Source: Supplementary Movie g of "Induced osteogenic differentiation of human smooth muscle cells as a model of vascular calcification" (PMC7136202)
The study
The authors isolate primary smooth muscle cells from diseased human arteries, compare them with commercial cells from a healthy coronary artery, and test how culture media (VascuLife, DMEM, M199) affect their markers, contractility, proliferation and response to osteogenic stimulation.

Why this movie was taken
It belongs to the contraction assay. Cells were stimulated with 10 µM carbachol and filmed at 37 °C and 5% CO2. Movies g to j show donors ID3 to ID6 after one passage in VascuLife medium; by order, g should be ID3 (cells from a diseased artery, first expanded in DMEM), but no label in the frames confirms the donor. Single greyscale transmitted-light panel, 5× or 10× objective, no fluorescent marker. The methods say the membrane of single cells was marked to help show changes in cell area. The printed clock runs from 0 to about 14 min, with about 31 distinct images (roughly 28 s apart if evenly spaced). Scale bar 500 µm.

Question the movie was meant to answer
Does the area or shape of these cells change during carbachol stimulation in VascuLife medium, and if so, in which cells and when?

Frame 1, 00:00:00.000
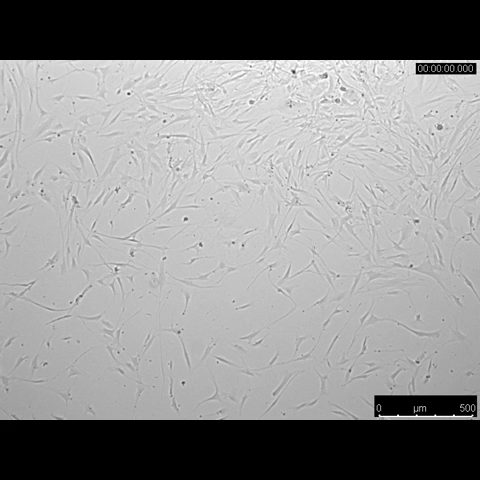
These are primary human arterial smooth muscle cells, probably donor ID3 from a diseased artery, spread on a culture surface after one passage in VascuLife. In the vessel wall such cells set tone. Carbachol mimics acetylcholine at muscarinic receptors, and in responsive smooth muscle, Gq signalling through the M3 type releases stored calcium, activates myosin light-chain kinase and drives myosin along actin, while Rho kinase helps sustain the force. A cell pulling on its adhesions should then shorten or lose spread area within minutes. Cultured smooth muscle often loses contractile proteins and muscarinic receptors as it becomes proliferative, so the assay asks whether these cells still have a working chain from receptor to motor.

At clock zero most cells are attached and extended. Many are slender spindles with long tapering processes; a few are broad, flat or branched. They crowd into roughly aligned streams in the upper part of the culture, where neighbours may restrain shortening, and lie sparsely below, where single outlines are easier to follow. Scattered small, dark round bodies are probably dead or loosely attached cells, and should not be read as contracted ones. Spindle shape alone does not prove contractility, and one frame cannot show whether carbachol has already acted; this is the reference for later shape.

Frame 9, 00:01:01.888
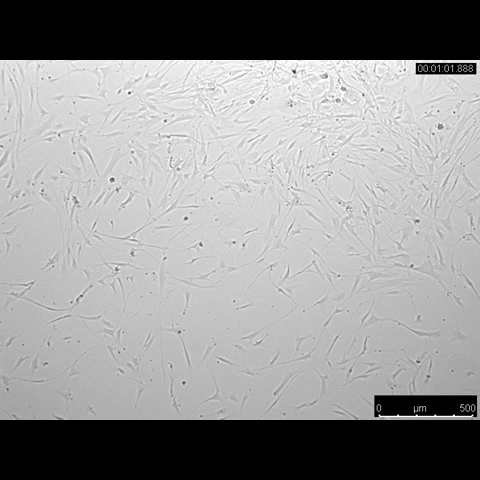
Most attached smooth muscle cells hold their spread shape through the first minute, but two have already begun to draw in. At the upper border of the sparse region, a bowed spindle pulls its free upper end back by roughly 10 to 20 µm, and a branched cell just above the large triangular cell becomes narrower and darker as one arm retracts. In responsive smooth muscle, muscarinic calcium release takes seconds and shortening can follow within a minute or so, so the timing would fit carbachol. Cells in culture also retract tails without any drug, and two cells cannot separate these. Elsewhere long tapering processes keep their tips, and the crowded streams show no gaps opening between neighbours. Those cells may have few receptors or little contractile protein, respond more slowly, or raise tension against firm adhesions without changing outline.

A dark round body now sits in a gap among spindles in the left part of the culture. No spread cell has vanished from that spot, so it is probably a loose or dead cell carried in by the medium, not a cell that rounded up by contracting. A blurred, out-of-focus body farther down has also gone, which fits drifting material.

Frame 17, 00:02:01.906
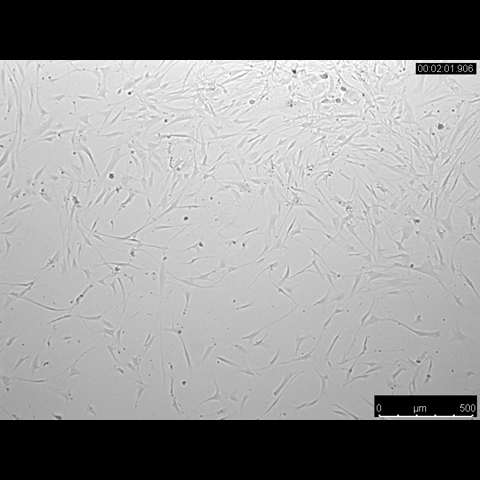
A few smooth muscle cells at separate sites are now shortening while most neighbours do not. A spindle cut by the lower edge of the view, toward the left, thickens and darkens as its body gathers, and the bowed spindle at the border of the sparse region has withdrawn its upper end by almost 20 µm since the start. Active tension pulling an end off weak adhesions would produce this, whether carbachol raised the tension or not. Around the gap in the left part of the culture, by contrast, the thick spindle keeps its tapered tip in place, the broad pale cell beside it keeps its width, and the long curved strand of joined cells stays at the same length. A fast contraction shared by the population is therefore unlikely, though cells that look still may hold tension against firm adhesions, or have few muscarinic receptors or little contractile protein.

The dark round body in that gap has shifted by roughly 20 µm, and its smooth outline now looks lobed. Neighbouring attached cells did not move with it, so it is weakly held and probably rolled or drifted. The lobes could be blebs on a dying cell, or a small clump turning to show another side; neither would be a contractile response to carbachol.

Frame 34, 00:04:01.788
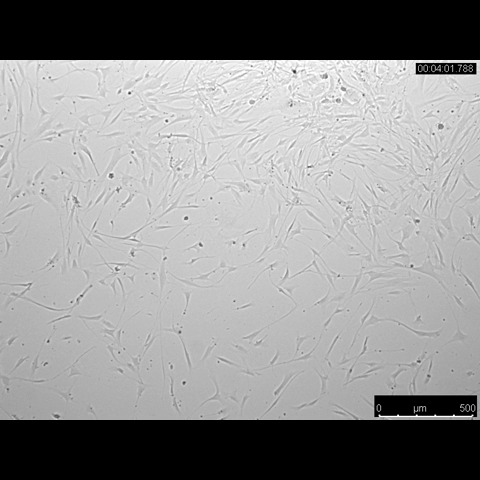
Several separate smooth muscle cells shorten between two and four minutes, although the population as a whole does not. The bowed spindle at the border of the sparse region has now pulled its upper end back by about 30 µm, steadily and not in one jump. The spindle at the lower edge has drawn into a dark, compact body, and the small cell at the left margin has shortened from about 80 to 65 µm. In the lower right part, a branched cell's bent arm straightens between two and three minutes, as a taut process would if an adhesion along it gave way. These cells are clearly under tension. Carbachol may have raised it, but ordinary tail retraction looks the same. The large triangular cell and the aligned spindles of the denser right part keep their outlines and spacing; weak receptor-to-motor coupling or isometric tension could explain that.

One small, refractile body travels roughly 350 µm past the attached spindles toward the crowded upper streams, without dragging them, and slows from about 220 to 130 µm per minute. This is far too fast for crawling smooth muscle, so it is probably a dead cell or debris in a medium current that is dying away. The lobed round body at left now stays put, perhaps settled or caught on the surface.

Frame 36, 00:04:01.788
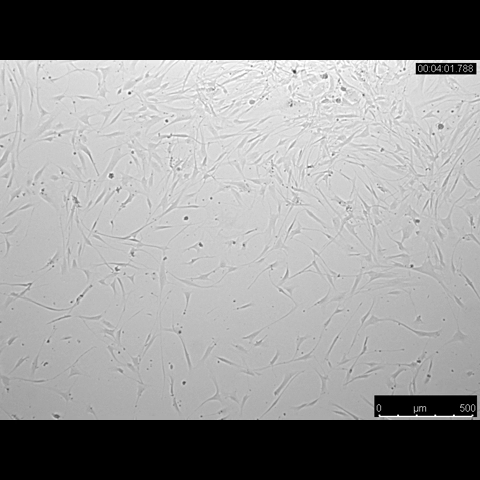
The smooth muscle cells cannot be assessed for any new response here, because the printed clock still reads 00:04:01.788 and this is the same recorded moment repeated. The unchanged spindles, the branched cells in the denser right part of the culture and the large triangular cell therefore add no evidence that the cells resist carbachol, and the still round bodies add none that they have settled or attached.

The case stands where it did at four minutes: a handful of scattered cells are drawing in while most hold their shape, with weak receptor-to-motor coupling and isometric tension against firm adhesions both possible for the majority. Whether more cells join, as Rho kinase keeps myosin active and edges draw in over several minutes, can only be tested once the clock advances.

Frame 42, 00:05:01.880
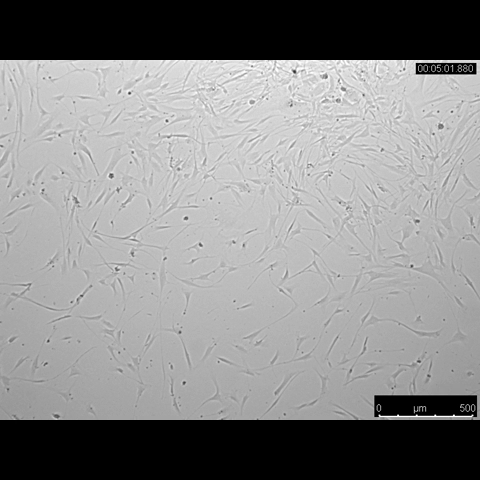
The small smooth muscle cell at the left margin now shortens faster, from about 63 to 53 µm, and becomes darker as its body thickens, while most cells hold their length and spread area through this minute. The bowed spindle at the border of the sparse region draws its upper end back by another 5 µm or so. Both cells have few neighbours, which fits the idea that free cells shorten most easily, but other isolated spindles do not move, so freedom from crowding is not enough. Along the same border, the long strand of joined cells keeps its junctions and its side spindle keeps its tip. Cells may therefore differ in receptor or contractile protein level, or in how firmly they are attached, and none of these can be seen directly.

The lobed round body at left has not moved for this minute, which supports the idea that it has settled or caught on the surface. The refractile body near the crowded streams moves only about 70 µm, so medium flow near the surface is probably weakening.

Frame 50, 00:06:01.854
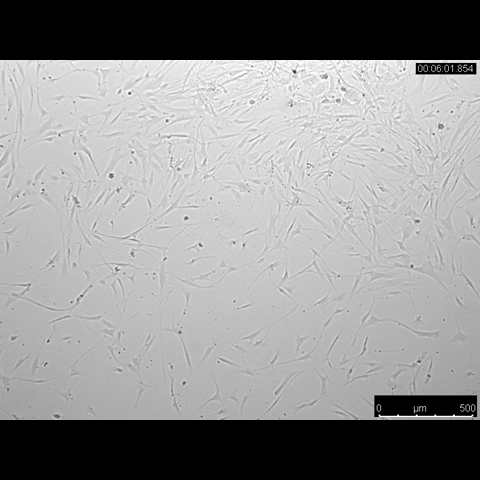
Several small smooth muscle cells compact between five and six minutes, the busiest minute so far, although the population still does not contract together. The cell at the left margin shortens from about 53 to 40 µm, half its starting length, with its lower end drawn toward the upper. Above it, below the left-hand streams, a small triangular cell pulls its apex down and goes from about 44 to 29 µm, and a short spindle in the lower left darkens and starts to turn. Progressive shortening toward one end makes contraction of these cells more likely than loose bodies settling over them. Their shared minute could reflect sustained, Rho-kinase-supported force building late, or chance among few events.

In the central gap, the branched cell keeps its long side process, and the pale, broad cells at the edge of the streams hold their outlines. The long curved strands also stay bowed. If they were anchored only at their ends, rising tension should pull them straighter, so this weakly favours little added force in them, although adhesions along their length could hold the same curve.

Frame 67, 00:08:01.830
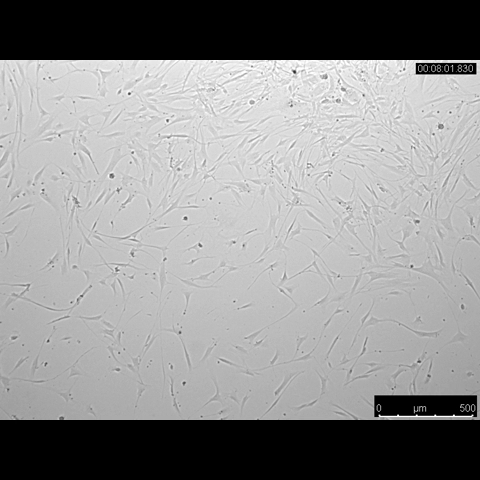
One attached smooth muscle cell shortens sharply, faster than the gradual shortening seen in other cells. Beside the long process of the large triangular cell in the right part of the culture, a slender spindle roughly 70 µm long becomes a compact, darker oval about 35 µm long. Most of the collapse falls between six and seven minutes, and the cell stays compact at eight. Its upper end is drawn in toward the lower end, as if the upper adhesion gave way and actomyosin tension pulled the body together. The thin processes alongside remain in place, so this was not a general disturbance.

It is not alone. Between seven and eight minutes a small branched cell in the left part of the culture, beside a cluster of dark bodies, loses its arms and becomes a compact crescent, and the spindle at the lower edge finishes rounding to about 30 µm. Carbachol may have raised tension in these cells, but weakly attached or dying cells could recoil the same way. Mitotic rounding is usually slower.

The triangular cell, the long curved strands and the crowded streams do not visibly shorten, so the response belongs to scattered single cells, not to the whole population.

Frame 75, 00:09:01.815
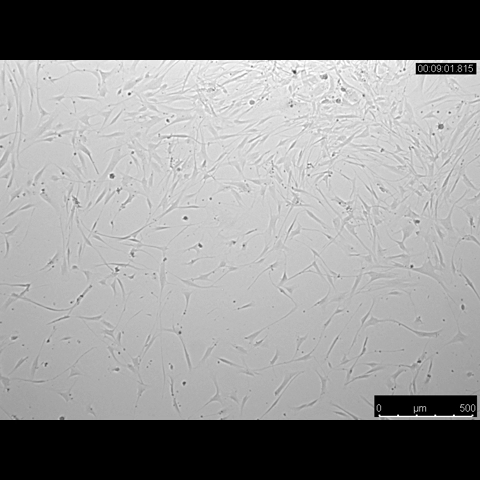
The smooth muscle cells show no new abrupt collapse between eight and nine minutes, and those that have already compacted do not spread again. The spindle that collapsed beside the long process of the triangular cell remains a compact, dark oval in essentially the same place, so it is probably still held to the surface and not floating free. That persistence does not reveal the cause: a contracted cell that has lost an adhesion would need time to rebuild it, and an injured cell would also stay compact. The bowed spindle at the border of the sparse region, whose upper end has come back by about 70 µm, now slows nearly to a stop, and the short spindle in the lower left completes its compaction. Slowing may mean that the remaining adhesions balance the pull.

In the crowded streams, the spindles keep their tips, the gaps between them stay the same size, and the branched cells keep their arms. The shortening so far is therefore a scattered, unsynchronised response of single cells, not the start of a delayed contraction of the whole population. Weak coupling from receptor to motor may explain the silent majority, although tension held without movement cannot be excluded.

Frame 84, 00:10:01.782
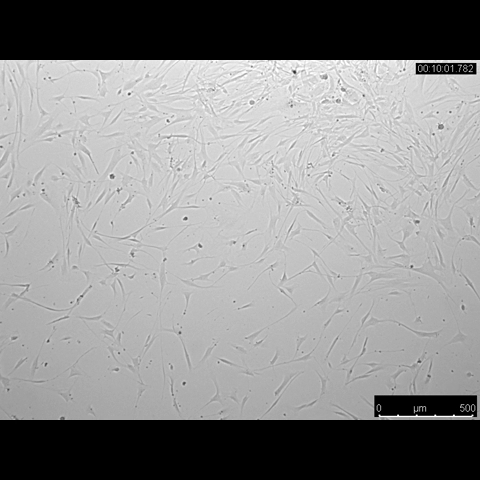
The smooth muscle cells hold their shape for another minute, so at ten minutes carbachol has still not produced a visible population response. The long S-shaped strand below the large triangular cell is a sensitive test: it spans roughly 400 µm, so even 5% shortening would shift an end by about 20 µm, yet both ends and the bend stay in place. The short spindles beneath it are less informative, because the same fractional shortening would move their tips only a few micrometres.

The cell that collapsed earlier remains a compact oval at the same spot, with no new processes and no visible blebs. It has therefore neither begun to respread nor visibly broken up, which leaves both contraction after a lost adhesion and injury possible. Low receptor or contractile protein levels probably explain the wider silence, but tension held against firm adhesions would look the same.

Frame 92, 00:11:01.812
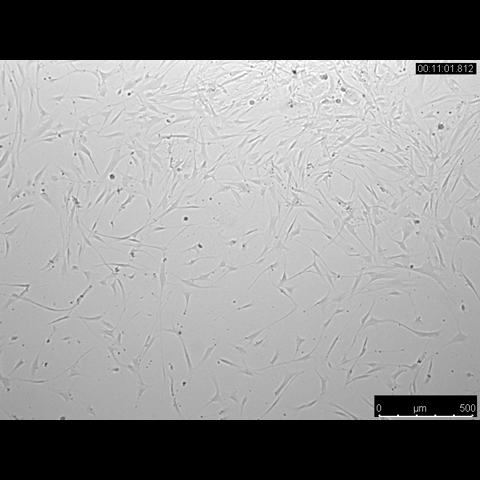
Two more smooth muscle cells draw in between ten and eleven minutes, so shortening is still starting in new cells late in the recording. A spindle near the left edge of the sparse region abruptly loses its upper tail, retracting that end by about 35 µm while its body thickens and darkens and its lower tip stays put. In the central sparse region, a three-armed spread cell begins to pull in one arm. In both, one attachment seems to give way while another holds, as expected when actomyosin tension exceeds the weaker adhesion. Such a late, cell-by-cell start fits chance adhesion failure under tension better than the first calcium rise after carbachol, which would have passed.

The large triangular cell and the smaller spread cell below it, joined by one thin, straight process, do not change: if either had pulled harder, the process or the less anchored cell should have shifted, yet both bodies and the process between them stay in place. The collapsed cell beside this process remains a compact oval, neither respreading nor breaking up. Without a calcium or force readout, the still cells could have signalled without changing shape.

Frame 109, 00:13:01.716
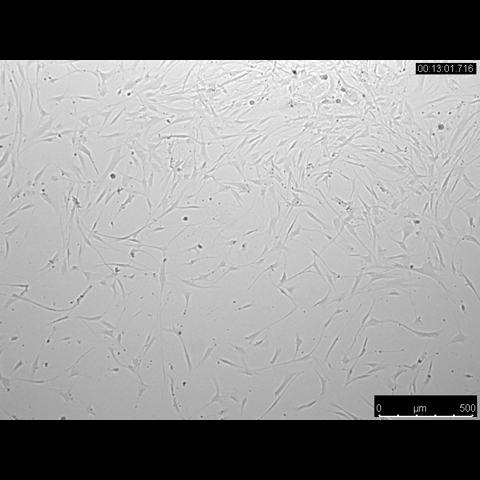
The smooth muscle cells still give no population-wide contraction by thirteen minutes, but scattered shape changes continue. The three-armed cell in the central sparse region, which had begun to pull in one arm, gathers further into a narrow, darker body by twelve minutes while its lower tail stays attached.

A small, isolated cell or loosely attached body near the lower right edge also changes form. Between eleven and twelve minutes its broad, pale, lobed outline becomes a darker, narrower oval, roughly 40 µm long, and it stays that way at thirteen. It remains in the same place, so it did not simply drift away. If it is a living cell, its edges may have drawn in as actomyosin tension overcame weak adhesions; a dying cell shrinking, or a loose body tipping onto its side, would look much the same. This makes it weaker evidence for contraction than the spindles, which clearly started out extended.

The earlier collapsed spindle remains compact, and the triangular cell, the S-shaped strand and the crowded spindles keep their lengths. Separate changes spread over many minutes fit sporadic loss of attachment under tension better than a synchronous carbachol response, though neither cause is proven.

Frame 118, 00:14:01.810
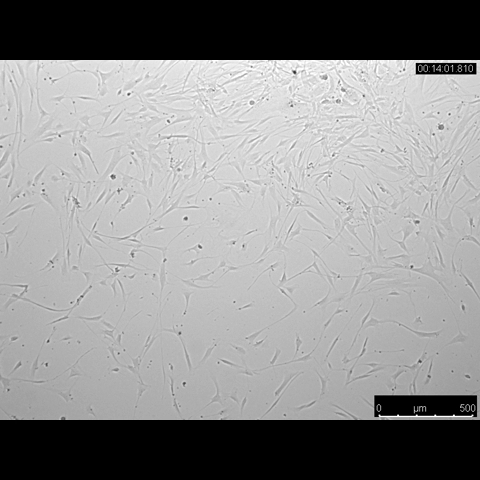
The smooth muscle cells finish the recording without a population-wide contraction: at fourteen minutes the triangular cell, its thin process, the S-shaped strand and the crowded spindles all keep their lengths over this last minute. The spindle that collapsed between six and seven minutes is still compact and has not respread, and neither have the small cells that drew in gradually. The forked cell pair at the left edge still pulls its tip back slowly.

The small body near the lower right edge loses its pale, drawn-out ends and becomes a shorter oval tilted to a new angle, while staying within several micrometres of the same spot. Turning in place suggests a weakly held cell or loose body, either pivoting or still rounding up, so I would now give it even less weight as a carbachol contraction.

For this donor, the visible answer is therefore about a dozen scattered, unsynchronised shortenings of uncertain cause among hundreds of cells. Weak muscarinic coupling or little contractile protein may explain the majority that stay still, but force held isometrically, or shortening of a few micrometres, would escape this assay. Without an untreated control, the shortenings cannot be credited to carbachol.

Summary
Cultured arterial smooth muscle cells pull through actomyosin against their adhesions. In responsive cells, carbachol acting on muscarinic receptors raises calcium and Rho-kinase activity, and cells shorten if the added force overcomes those adhesions. Here the large triangular cell and the crowded streams show no clear shortening over 14 minutes, and most cells remain spread. About a dozen scattered cells, mostly in the sparse region, do draw in, each at its own time.

The earliest is a bowed spindle at the border of the sparse region, whose upper end retreats by about 70 µm, at roughly 8 µm per minute until eight minutes and then hardly at all. A spindle at the lower edge rounds from one to three minutes and compacts further by seven. The small cell at the left margin halves its length, from about 80 to 40 µm, by six minutes, when a small triangular cell also compacts. One spindle collapses from about 70 to 35 µm between six and seven minutes, a branched cell becomes a crescent by eight, and others lose a tail or arm after ten. A branched cell near the lower edge slowly withdraws one process by roughly 40 µm. The S-shaped strand hardly changes: its ruffled lower edge narrows by about 10 µm while its thin tip stays. None of the compacted cells respreads. The whole field drifts by only about 5 µm, too little to explain these changes. Low receptor coupling, few contractile proteins or isometric tension could explain the limited response.

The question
The movie answers this partly. A small minority of cells lose length and visible spread area, without synchronous contraction of the population. The 0, 4 and 8 minute frames show the bowed spindle retracting; 0 to 6 minutes shows the left-margin cell compacting; the frames at 6 and 8 minutes bracket the abrupt collapse; 10 and 11 minutes show a late tail loss. The small body near the lower right edge, changing at 11 to 14 minutes, is ambiguous. With one image per minute, faster steps are not resolved. Without an untreated control or known carbachol addition time, the cause stays open, as does donor identity. The movie of the next donor in the series also shows scattered single cells compacting, but it too was stimulated, so it is not a control.

In other work, carbachol reduces the area of isolated vascular smooth muscle cells on soft gels and atropine prevents this; the same authors argue that on stiff plastic or glass, area changes reflect membrane retraction more than contraction (PMC8830533). Cholinergic contraction is typical of coronary arteries but not of most other arteries (PMC8873054), so the artery of origin matters here.

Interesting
First, visible retraction is found mainly among sparse cells, while the streams show no coordinated movement beyond a few micrometres. Neighbours may stabilise adhesions, or crowding may hide single-cell changes. I am sure of the retraction, less of the density effect. Tracing outlines at controlled densities, with vehicle, atropine and Rho-kinase inhibitor, would separate carbachol contraction from ordinary tail retraction.

Second, cells shorten in two ways: the bowed spindle and the left-margin cell over several minutes, and the spindle beside the triangular cell mostly within one. The abrupt kind probably reflects sudden adhesion failure under tension, but injury is possible. A bent arm in the lower right also straightens between two and three minutes, which fits tension already present. I am sure of the shape changes, not the cause. Paxillin and calcium imaging, traction force microscopy and a viability dye would help.

Third, the lobed round body that appears at left by one minute later stays almost in place. It could be a dying cell or a clump; confidence is low. In other work, apoptotic bodies from smooth muscle can act as a nidus for calcium phosphate (PMC6502780), so annexin V and caspase staining, followed by calcium staining under osteogenic conditions, would be worthwhile.

